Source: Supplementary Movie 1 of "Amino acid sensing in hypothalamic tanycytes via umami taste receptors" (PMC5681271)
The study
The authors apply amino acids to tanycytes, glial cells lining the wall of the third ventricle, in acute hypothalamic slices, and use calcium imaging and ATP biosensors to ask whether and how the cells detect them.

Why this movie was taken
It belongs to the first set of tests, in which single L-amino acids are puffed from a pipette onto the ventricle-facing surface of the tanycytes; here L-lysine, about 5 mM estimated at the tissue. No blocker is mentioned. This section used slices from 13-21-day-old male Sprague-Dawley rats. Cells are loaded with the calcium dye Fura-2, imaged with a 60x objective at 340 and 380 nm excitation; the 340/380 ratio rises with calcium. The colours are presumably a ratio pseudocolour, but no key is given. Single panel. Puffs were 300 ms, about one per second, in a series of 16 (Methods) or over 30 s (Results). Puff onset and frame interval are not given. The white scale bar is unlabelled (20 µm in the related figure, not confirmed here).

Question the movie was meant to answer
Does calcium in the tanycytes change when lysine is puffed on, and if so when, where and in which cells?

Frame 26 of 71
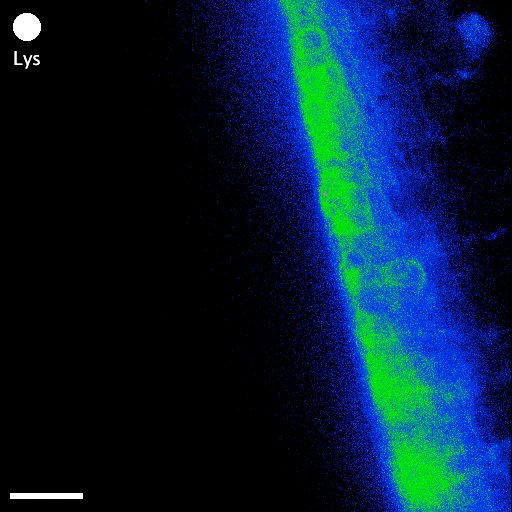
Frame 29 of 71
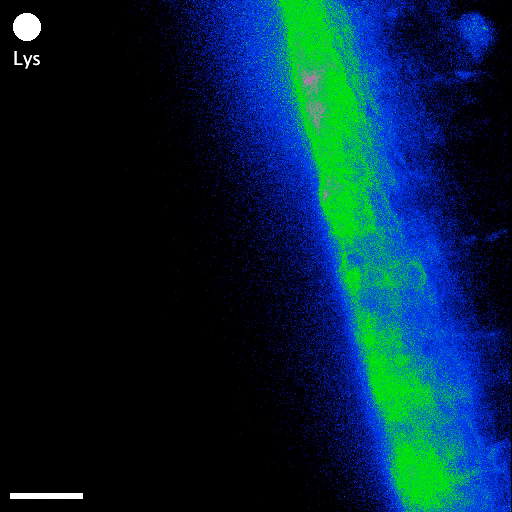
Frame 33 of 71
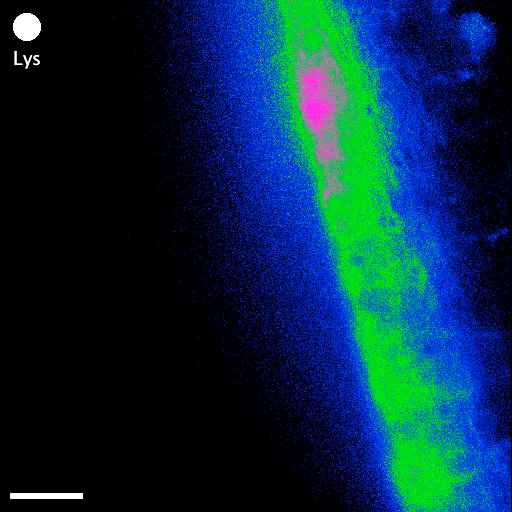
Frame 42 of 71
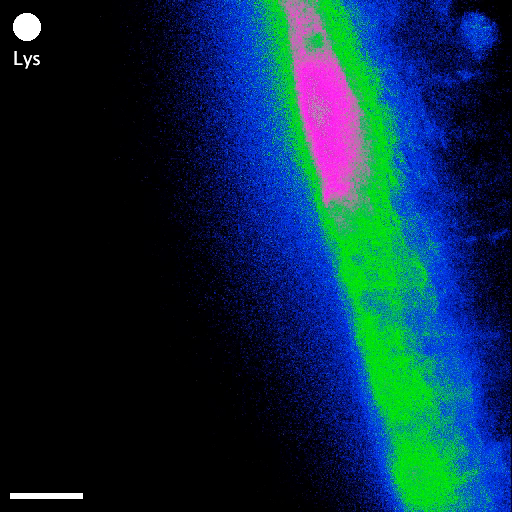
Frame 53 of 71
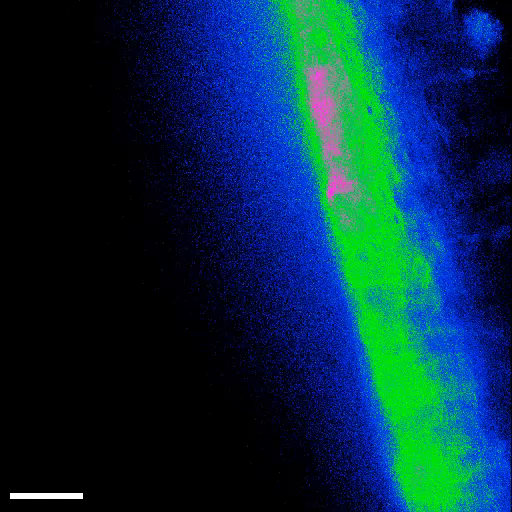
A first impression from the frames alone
The core seems to decline over three images while lysine is still on and the lower end is still gaining. A speckled patch inside the domain is largest at frames 38-40, smaller at 42-44 and almost gone at 46-48. The marker stays on and the lower end fills in and widens. In this display, speckle also marks the transition from moderate to high level, so speckle inside the high domain is probably the start of a still higher level. On that reading the core peaks near frame 37 and fades over two further images, not only at frame 45 as the summary says. Cells would then adapt or run down their stores on their own clocks, early responders first. A shared fall in lysine would not explain the rising lower end. Drift or an unknown pseudocolour key could mislead.

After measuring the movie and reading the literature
Early cells fade while neighbours still brighten
When lysine is puffed onto cells lining a brain cavity, part of the wall that lit up first starts to fade one image before the puffing marker goes off while nearby parts are still brightening, a pattern the paper's own graphs already show for single cells.

What could not be tested comes first: no raw ratios, no lysine measurement, no true puff times and no prolonged exposure are available, so why the cells fade is open.

Tanycytes line the third ventricle and answer lysine with a calcium rise that starts in one stretch of wall and spreads. The first reader saw the brightest core dim while lysine was marked as on and the lower end still gained. That holds in part. Of 45 responding tiles, 12 had fallen from an earlier peak by the last marker image and 10 were still rising. But 10 of the 12 peaked at frame 43, so the fall is mostly one image deep rather than three.

The movie has 18 real images, 11 under the marker. The grey speckle in the core is lighter than the grey of the green-magenta step (luma about 157 v 141) and arises inside pure magenta, so a higher level is the simplest reading, although no key exists. It covers 24%, 19% and 3% of the core at frames 39, 43 and 47. Without using the speckle, the domain is flat from 39 to 43 and falls at 47 (area 5748, 5845, 5384 px), while the lower end grows (625, 1103, 1410 px). Shifts between these images are 0.15 px or less. Haze beside the core stays flat and does not help.

Among the other movies the pattern repeats in one of two. With arginine, 35 of 91 tiles had fallen and 22 were rising; with alanine, 0 of 21 had fallen. It is therefore not shown to be general across amino acids.

The likeliest biology is a wave of self-limited transients. This group has already described such waves for glucose and sweeteners, relayed by ATP. A changing lysine supply is the main rival: the paper gives both 16 puffs at about one per second and 30 s, so puffing might have ended before the marker did. Adaptation and store run-down are guesses.

The paper already plots the phenomenon. Ratio traces of some single cells fall under the puff bar while others climb for arginine (Fig 1E; Fig 5C), alanine and lysine (Fig 7A,B); I found no comment in the text. The lysine example in Fig 1E goes the other way, peaking after the bar. What is left as new is only the spatial layout in one slice. A real but ordinary observation, mistimed by the first reader, with an untested cause.

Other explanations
(a) Lysine at the cells changing before marker-off: puffs may have ended early (Methods 16 puffs at about 1 per second; Results 30 s) or the plume moved. For: the fall comes in the last marker image; neither timing nor concentration is in the movie. Against: a uniform fall in lysine alone would not make lower end and top rise, though a delayed ATP wave could. 0.27; can coexist with the above.
(b) Display artefact (speckle is noise or a lower level). Against: luma 157 v 141; falls also measured without speckle. 0.03.
(c) Drift or focus. Against: 0.15 px or less, opposite signs in neighbouring segments. Focus not fully excluded, as my sharpness measure was noise-dominated. 0.07.
(d) Bleaching. Against: other tiles rise meanwhile. 0.02.
(e) Adaptation or store run-down specifically, as the first reader proposed: a sub-case of the best explanation, untested.

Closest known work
Nearest opened: PMC5681271 (source), whose ROI traces show the same staggered within-puff decline for Arg, Ala and Lys, without spatial layout or comment.
PMC5363357 (same group; passages opened): sweeteners and glucose evoke waves between tanycytes; slow primary response plus rapid large propagating peak outlasting the stimulus; AceK responses short-lived. Same: propagating transients. Differs: stimulus, and no map of decline during the puff in the passages read.
PMC6476911: abstract opening only. Frayling 2011: known only as cited in PMC5363357; not found by my search.
Left as new: only the spatial layout in this one movie of where the fall and the rise sit.

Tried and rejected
Speckle as the green-magenta transition: rejected on luma. Lateral drift: rejected for frames 39-47. Decline over all three images: not supported beyond a weak speckle change (0.24 to 0.19); 10 of 12 falling tiles peak at frame 43. Haze as a readout of the core: flat, and not local elsewhere. Generality across amino acids: fails in the alanine movie, 0 of 21 tiles. Sharpness measure: uninformative. First drift script failed and was replaced. Literature search for asynchronous decline in glia found nothing closer.

